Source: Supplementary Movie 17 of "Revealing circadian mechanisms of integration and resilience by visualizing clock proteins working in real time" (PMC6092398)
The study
The authors use high-speed atomic force microscopy (HS-AFM) to film single molecules of the purified cyanobacterial (Synechococcus elongatus) clock proteins KaiA and KaiC, and test whether their interaction depends on how phosphorylated KaiC is.

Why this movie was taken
It is the highly phosphorylated case of a pair; another movie shows 27% phosphorylated KaiC. Native wild-type KaiC hexamers, about 81% phosphorylated, are fixed on AP-mica (aminosilane-treated mica) with the C-terminal (CII) face up, the face carrying the tentacles to which KaiA can bind. KaiA is in the buffer (0.4 µM in the matching figure), without ATP. There are no fluorescent markers: the orange scale shows surface height, brighter being higher. The authors read a brighter spot on a hexamer as bound KaiA. Single panel, opening with a title card; labelled 10 frames per second, with a printed clock from 0 to 9.9 s. The scale bar appears to read 25 nm, but is dim under the title card.

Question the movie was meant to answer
Does KaiA bind these KaiC hexamers, and if so, how often and for how long?

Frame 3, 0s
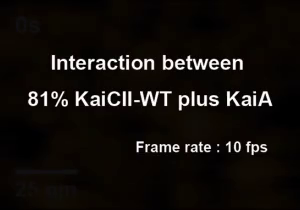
The system is the core of the cyanobacterial clock, reduced to two purified proteins. KaiC forms a hexamer of two stacked rings, CI and CII, and each CII subunit ends in a flexible C-terminal tentacle. From other work, KaiA acts as a dimer that captures these tentacles and holds the adjoining A-loops out of the ring, favouring autophosphorylation of KaiC at S431 and T432. Over hours, phosphorylation stiffens CII and opens the way for KaiB, which binds CI and sequesters KaiA, so KaiC then dephosphorylates.

Here the hexamers are already about 81% phosphorylated and fixed with their tentacles facing the solution, and no KaiB is listed. The experiment can therefore ask whether KaiC's own phosphorylation state sets how often KaiA lands and how long it stays. With phosphorylation changing over hours, that state should stay essentially constant during 9.9 s. Binding should appear as added height on a hexamer, although visits much shorter than the 0.1 s frame interval could be missed or blurred.

At 0 s the title card darkens the surface so strongly that only faint, diffuse relief shows through. I cannot resolve individual hexamers or tell which, if any, carry KaiA, so the starting occupancy remains unknown.

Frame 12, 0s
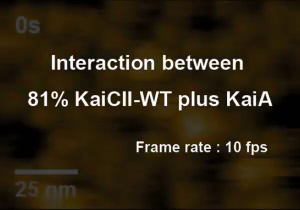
No molecular time has passed: the clock still reads 0 s, so the brightening is the title card fading, not KaiA arriving. The same instant is simply easier to read, and it shows crowded KaiC separated by lower gaps, probably substrate between proteins. Individual rings are still not clearly outlined.

One compact site right of centre stands higher than its surroundings, making it a candidate for KaiA already holding a KaiC tentacle at the start, which modestly updates my earlier note that no occupancy could be read. Such prior binding would be plausible because KaiA was already in solution. A single height image cannot settle it, since a tall or tilted hexamer, or one whose tentacles bunch up, could look similar. The test is what happens next: a bound KaiA should eventually leave and drop the site to the height of its neighbours, whereas a fixed bump should persist.

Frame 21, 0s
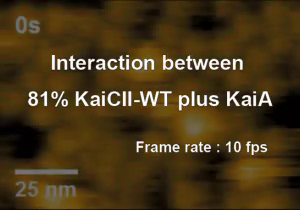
KaiA and KaiC have still had no time to act: the clock remains at 0 s, and the whole surface brightens together as the title card fades, so no binding or release can be read from this interval.

The clearer view does add to the starting picture. The candidate KaiA site keeps its place and stands out as a compact peak, roughly as wide as a single hexamer (about 10 nm from other work) or less. That fits one KaiA dimer on one KaiC, but also a single tall or tilted hexamer. A second, broader raised patch near the lower right is broken into streaks along the scan lines, as is the low gap beside it. Protein there may be loosely held and shifting while the tip passes, whether a mobile KaiA or a poorly anchored KaiC, although imperfect tip tracking could look the same. I would not count that patch as bound KaiA yet.

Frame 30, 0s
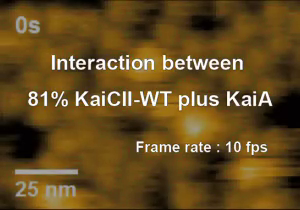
KaiA and KaiC again had no time to act: the clock stays at 0 s and the same height image brightens as the title fades, with even the scan-line streaks in the mobile-looking patch unchanged. The candidate KaiA's steadiness therefore says nothing about its dwell time, which can only be counted once the clock runs.

The clearer view shows that the KaiC layer is uneven in height. Besides the compact peak, a broader, lower rise lies above and left of it, and another raised area sits at the lower left edge, partly under the scale label. Either could carry KaiA, but hexamers seated at different heights or tilts would probably give similar relief. This makes absolute height a weak test of binding in this crowded layer; a rise and fall at one hexamer while its neighbours stay level would be much stronger evidence.

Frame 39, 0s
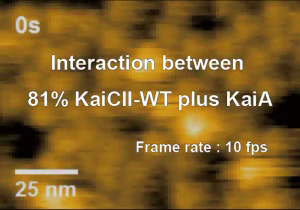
KaiA and KaiC have still had no time to act: the clock stays at 0 s, and the same height image has only brightened, so nothing landed or left.

Now that the relief is nearly at full contrast, it allows a rough starting count. By the scale bar the field is about 120 by 84 nm, room for several dozen hexamers of about 10 nm, yet only one compact peak stands clearly above its neighbours, with a few broader, ambiguous rises. If that peak is KaiA, few of these highly phosphorylated hexamers carry it at this instant, even though KaiA is free in the buffer. Low occupancy could mean that KaiA lands rarely, that it leaves quickly, or that some fixed hexamers have tentacles it cannot reach. One snapshot cannot separate these; repeated arrivals and departures at single hexamers are needed.

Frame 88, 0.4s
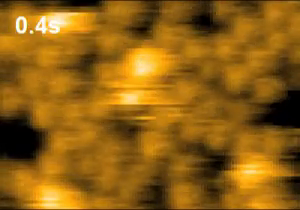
KaiA now appears to be exchanging rapidly on this highly phosphorylated KaiC. The compact peak followed from the start is intact at 0.1 s, breaks into a few raised lines at 0.2 s, and by 0.3 s its site is level with the surrounding layer. That passes the earlier test and argues against a permanently tall hexamer. Most likely a KaiA dimer let go of the tentacles within about 0.2 s, leaving KaiC in place. Its arrival was not seen, so its full dwell time is unknown.

The rise above it is already high at 0 s and stays raised in every frame to 0.4 s as a compact peak, making it a stronger candidate than I first judged: KaiA was probably bound there from the start. Just below that peak, roughly 14 nm from the departing KaiA, streaky signal is present at 0.1 s, before the departure, and persists at 0.3 s. By 0.4 s the brightest part lies further left and ends abruptly along a scan line, as if KaiA moved or left while being scanned. Another high, streaky patch appears at the upper left at 0.4 s. Whether the departed KaiA joined any of these sites cannot be told from unlabelled molecules.

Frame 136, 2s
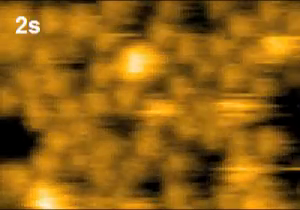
KaiA is visiting these highly phosphorylated hexamers with very different dwell times. To the upper right of the layer, a site level at 1.6 s carries a tall peak at 1.7 s, a lower one at 1.8 s, and is level again by 1.9 s, while the neighbouring KaiC relief keeps its place. That rise and fall on a level background is the best sign yet of a whole visit, lasting roughly 0.2 s. KaiA probably caught a tentacle without a stable hold. As it goes, a new peak stands beside the right-hand gap at 1.9 s, about 16 nm away, and turns streaky by 2 s. The timing fits KaiA being caught again by a nearby hexamer, but an independent arrival would look the same.

The peak above centre behaves differently, raised in every frame through 2 s. If one KaiA stayed on throughout, it has held for at least 2 s, though an exchange between scans would look the same. Just below it, weak streaky signal vanishes at 1.2 s, becomes a compact peak at 1.3 s, and then stays raised with varying firmness through 2 s: one loosely held KaiA or quick repeated contacts.

The lower-right patch also sharpens and weakens in place, so I now consider it a possible binding site. The lower-left rise persists and could still be a tall KaiC.

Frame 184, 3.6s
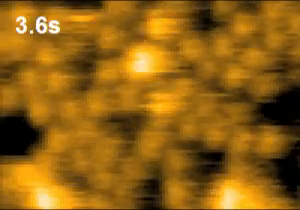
KaiA keeps landing on and leaving these highly phosphorylated hexamers, mostly within a second, while the KaiC layer stays largely in place. Even the steadiest site, above centre, lets go briefly: its peak smears into lines at 2.6 s, is almost level at 2.7 s and is tall again at 2.8 s. Either KaiA left and was replaced within about 0.1 s, or it swung out of the tip's reach on a flexible tentacle and came back. The site breaks into streaks again at 3.1 and 3.3 s and recovers each time, so its long occupancy is not one undisturbed hold.

On the left, one site is level at 2.6 s, raised from 2.7 to 3 s and level at 3.1 s, a probable complete visit of about 0.4 s. Its neighbour is raised from 2.3 to 2.5 s, level at 2.6 and 2.7 s, raised again from 2.9 to 3.5 s, then level, as if revisited. Beside the right-hand gap, the candidate that appeared at 1.9 s weakens at 2.1 s, sharpens by 2.4 s and has gone by 2.7 s. The spot below the above-centre site empties around 2.3 s and refills from 2.9 s. At the lower-right edge, a rise present from about 2.8 s grows into a strong peak by 3.6 s, suggesting a longer-held KaiA there.

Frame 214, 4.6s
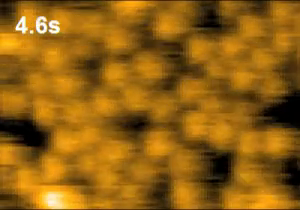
KaiA has now let go at most of its occupied sites, leaving the KaiC layer almost bare. Above centre, the longest-followed candidate stays raised through 4.3 s, then is level by 4.4 s, and at 4.6 s a hexamer at its neighbours' height remains there. KaiC thus appears to have stayed put while KaiA left. Since this site had already dropped almost to the layer at 2.7 s, the safest reading of the latest stay is about 1.5 s, from 2.8 s; replacements or quick rebinding could have split it further. The site below it empties between 3.7 and 3.8 s and stays level.

The lower-right peak, which I called longer-held, flattens and breaks into streaks from 3.8 s, leaving a low rise, so its attachment was probably loose. A second peak appears at the lower edge only from 3.8 to 4 s, another brief visit. At the lower left, the broad rise loses its upper part by 4.4 s but keeps a compact peak: either KaiA left one of two adjoining sites, or loosely anchored protein shifted. That surviving peak could be a durable complex or a tall KaiC.

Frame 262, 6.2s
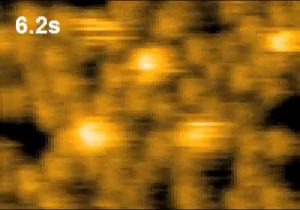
KaiA has returned to the layer, so the lull at 4.6 s was probably a chance gap between visits, not a loss of binding ability. The hexamer above centre, level from 4.4 through 5.4 s, carries a peak at 5.5 s that recurs in every frame to 6.2 s, sometimes compact, sometimes broken into lines. That apparent rebinding at a site emptied earlier suggests its tentacles stayed usable. On the left, a broad, smeared signal at 5 s weakens and breaks into lines at 5.1 s, becomes a low peak at 5.2 s and a tall one at 5.3 s, then recurs through 6.2 s: either one stay of at least 1.2 s or quick exchanges.

At the left site, loose signal clearly precedes the firm peak, building over about 0.3 s. A flexible tentacle may first tether KaiA before it settles into a firmer hold, though brief failed contacts could look similar. Above centre there is no such clear order, since firm and broken images alternate. At 6.2 s, new candidates also appear right of centre and near the upper right edge.

The lower-left peak is cut to a few lines at 5.1 s and its site is level from 5.2 s. The layer hardly moves across that moment, so drift past the image edge does not explain the loss, and a permanently tall KaiC becomes unlikely. If it was one KaiA, it had held for about 5 s; a loosely anchored protein coming off the surface remains possible.

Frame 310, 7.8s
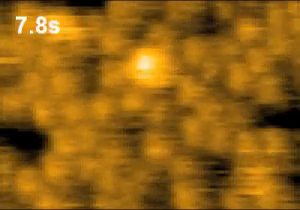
KaiA now leaves three sites but stays at a fourth, so dwell time varies even within one layer of highly phosphorylated KaiC. The upper-right candidate is gone by 6.3 s, after a single frame. The left one, building since 5 s, is still tall at 6.7 s and level at 6.8 s: an apparent stay of 1.5 to 1.8 s that ends within about 0.1 s. A lone raised scan line there at 7.5 s could be a fleeting contact or a tracking error.

The site right of centre is streaky from 6.2 to 6.4 s, compact from 6.5 to 6.8 s, low and broken at 6.9 s, tall again at 7 and 7.1 s, then lower and ragged until it is level by 7.5 s. This supports the earlier idea of loose tethering before a firmer hold. Its release also passes through a weaker state, perhaps as KaiA loses some of its tentacle contacts, but the recovery after 6.9 s shows that loosening can be reversed, and the left site's clean exit shows that it is not always seen before release.

Above centre, KaiA appears bound through 7.8 s, raised in every frame for about 2.3 s since 5.5 s, though undetected exchange remains possible. Weaker rises beside it at 7.2 and 7.5 s are gone by 7.8 s, probably brief contacts with neighbouring hexamers.

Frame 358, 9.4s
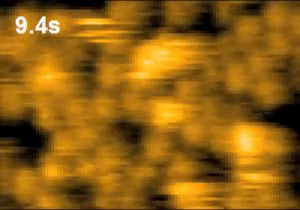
KaiA is landing on more hexamers again, including some it used earlier, after an interval in which one site dominated. Above centre, the bound KaiA stays compact and tall through 8.5 s, for an apparent stay of 3 s since 5.5 s. At 8.5 s a second, streaky signal appears beside it, firming over the next two frames about 14 nm away, roughly the spacing of neighbouring hexamers. Because the first peak is still at full height when the second arrives, a second KaiA binding next door is the likelier reading, rather than one KaiA stepping across. From 8.9 s the two merge into one elongated, streaky rise, so a KaiA reaching between adjacent KaiC is not excluded.

Below the right-hand gap, loose signal at 8.4 s fades by 8.6 s, returns at 8.8 s and, after a brief peak at 9 s, becomes a steady one from 9.2 to 9.4 s, another case of loose contact preceding capture. Below the above-centre site, the spot that was visited repeatedly until 3.7 s is raised again from 9.1 s. On the left, a rise present from about 9.2 s also returns to a site visited earlier, at 2.9 to 3.5 s. These reuses suggest that some hexamers present tentacles KaiA can reach more easily. A rise at the lower edge is too new to time. The lower-right patch stays streaky, so any contact there remains loose.

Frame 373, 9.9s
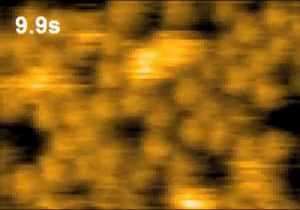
KaiA is still turning over when the record ends, with stays ranging from about a tenth of a second to seconds. Above centre, the elongated rise again resolves into two peaks about 14 nm apart from 9.5 to 9.8 s. This favours two KaiA on neighbouring hexamers over one KaiA bridging them.

Above the right-hand gap, a compact peak appears only at 9.5 s, probably a visit under 0.2 s, at or next to the site visited just as briefly at 1.7 s. The reused spot below the above-centre site shrinks to one raised line then and is level by 9.6 s. Below the gap, the peak turns streaky at 9.6 s, stands tall at 9.7 s and is gone by 9.8 s, so loosening need not lead directly to release. KaiA on the left remains loosely held, while the lower-edge candidate persists.

KaiA therefore appears to bind this highly phosphorylated KaiC repeatedly and reversibly. Whether phosphorylation shortens or reduces those visits requires the 27% comparison.

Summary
KaiC hexamers present flexible C-terminal tentacles. From other work, a KaiA dimer captures them and promotes KaiC autophosphorylation, the rising phase of the cyanobacterial clock. Here KaiC is already about 81% phosphorylated, and KaiA appears to land and leave repeatedly while the KaiC layer stays largely in place.

A compact peak right of centre at 0 s is level by 0.3 s. A site above centre is raised until 4.3 s, except for a near-complete drop at 2.7 s; visits elsewhere at 1.7–1.8 s and 2.7–3 s last about 0.2 and 0.4 s. The layer is nearly bare at 4.6 s, then KaiA returns: a left site is held from 5 to 6.7 s, one right of centre from 6.2 to 7.4 s, and the one above centre from 5.5 s to the end, joined by a neighbouring peak at 8.5 s. By 9.5 s about six sites are raised. The lower-left peak, present from the start, disappears at 5.1–5.2 s without matching drift, so release of KaiA, or loss of a loosely anchored protein, is likelier than a permanently tall KaiC.

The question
KaiA probably does bind this highly phosphorylated KaiC, transiently and on few hexamers at a time. Level sites rise and fall again while neighbours stay put (1.7–1.8 s; 2.7–3 s; 5–6.7 s). In the paper's movie of KaiC lacking the tentacles, with KaiA, the layer stays level apart from isolated raised scan lines and one steady tall spot, which supports reading the transient peaks here, but not single lines, as KaiA. Occupancy ranges from almost none (4.6 s) to about six candidate sites (9.5 s). Apparent stays run from under 0.2 s (6.2 s; 9.5 s) to several seconds: at least 4.4 s above centre (5.5–9.9 s), and about 5 s at the lower left if that was KaiA. Many last under a second. The seconds-and-below range agrees with the timescale later modelling adopted from this study (PMC7907350).

The movie answers partly: binding and reversibility are fairly clear, but rates are rough. Molecules are unlabelled, contacts shorter than a frame may be missed, and rebinding can look like one stay. In the paired 27% movie, raised signal covers roughly three times more of the field and persists longer, which suggests firmer binding to less phosphorylated KaiC. Differing height scales and tip shape make that comparison provisional, although native mass spectrometry also found unphosphorylatable KaiC more reactive with KaiA than a phosphomimic, in the presence of ATP (PMC6549140).

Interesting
First, streaky signal sometimes precedes a firm peak (5–5.3 s; 6.2–6.5 s; 8.4–9.2 s), but firm peaks also loosen and recover (6.9–7 s; 9.6–9.7 s) or vanish cleanly (6.7–6.8 s). KaiA may be tethered by one tentacle before and between tighter holds. Confidence is moderate to low, since tip tracking can cause streaks. Faster line scanning at one hexamer, or shortened tentacles, would test this.

Second, KaiA reuses certain sites: above centre for most of the movie, right of centre at 0 and 6.2 s, below the above-centre site until 3.7 s and again at 9.1 s, and on the left at 2.3–3.5 and 9.2–9.9 s. An average of 81% may hide less phosphorylated hexamers that bind better, or some tentacles may be more accessible. Reuse is moderately certain, its cause is not. Uniform phosphomimetic KaiC and longer, drift-corrected records should show whether the preference disappears.

Third, KaiA signals tend to appear close together: two peaks about 14 nm apart from 8.5 s, and a peak beside the right-hand gap just as one about 16 nm away vanishes (1.8–1.9 s). Departing KaiA might be recaptured nearby, prolonging local binding in crowded layers. This is a guess from few events; sparser KaiC layers and labelled KaiA could test it.

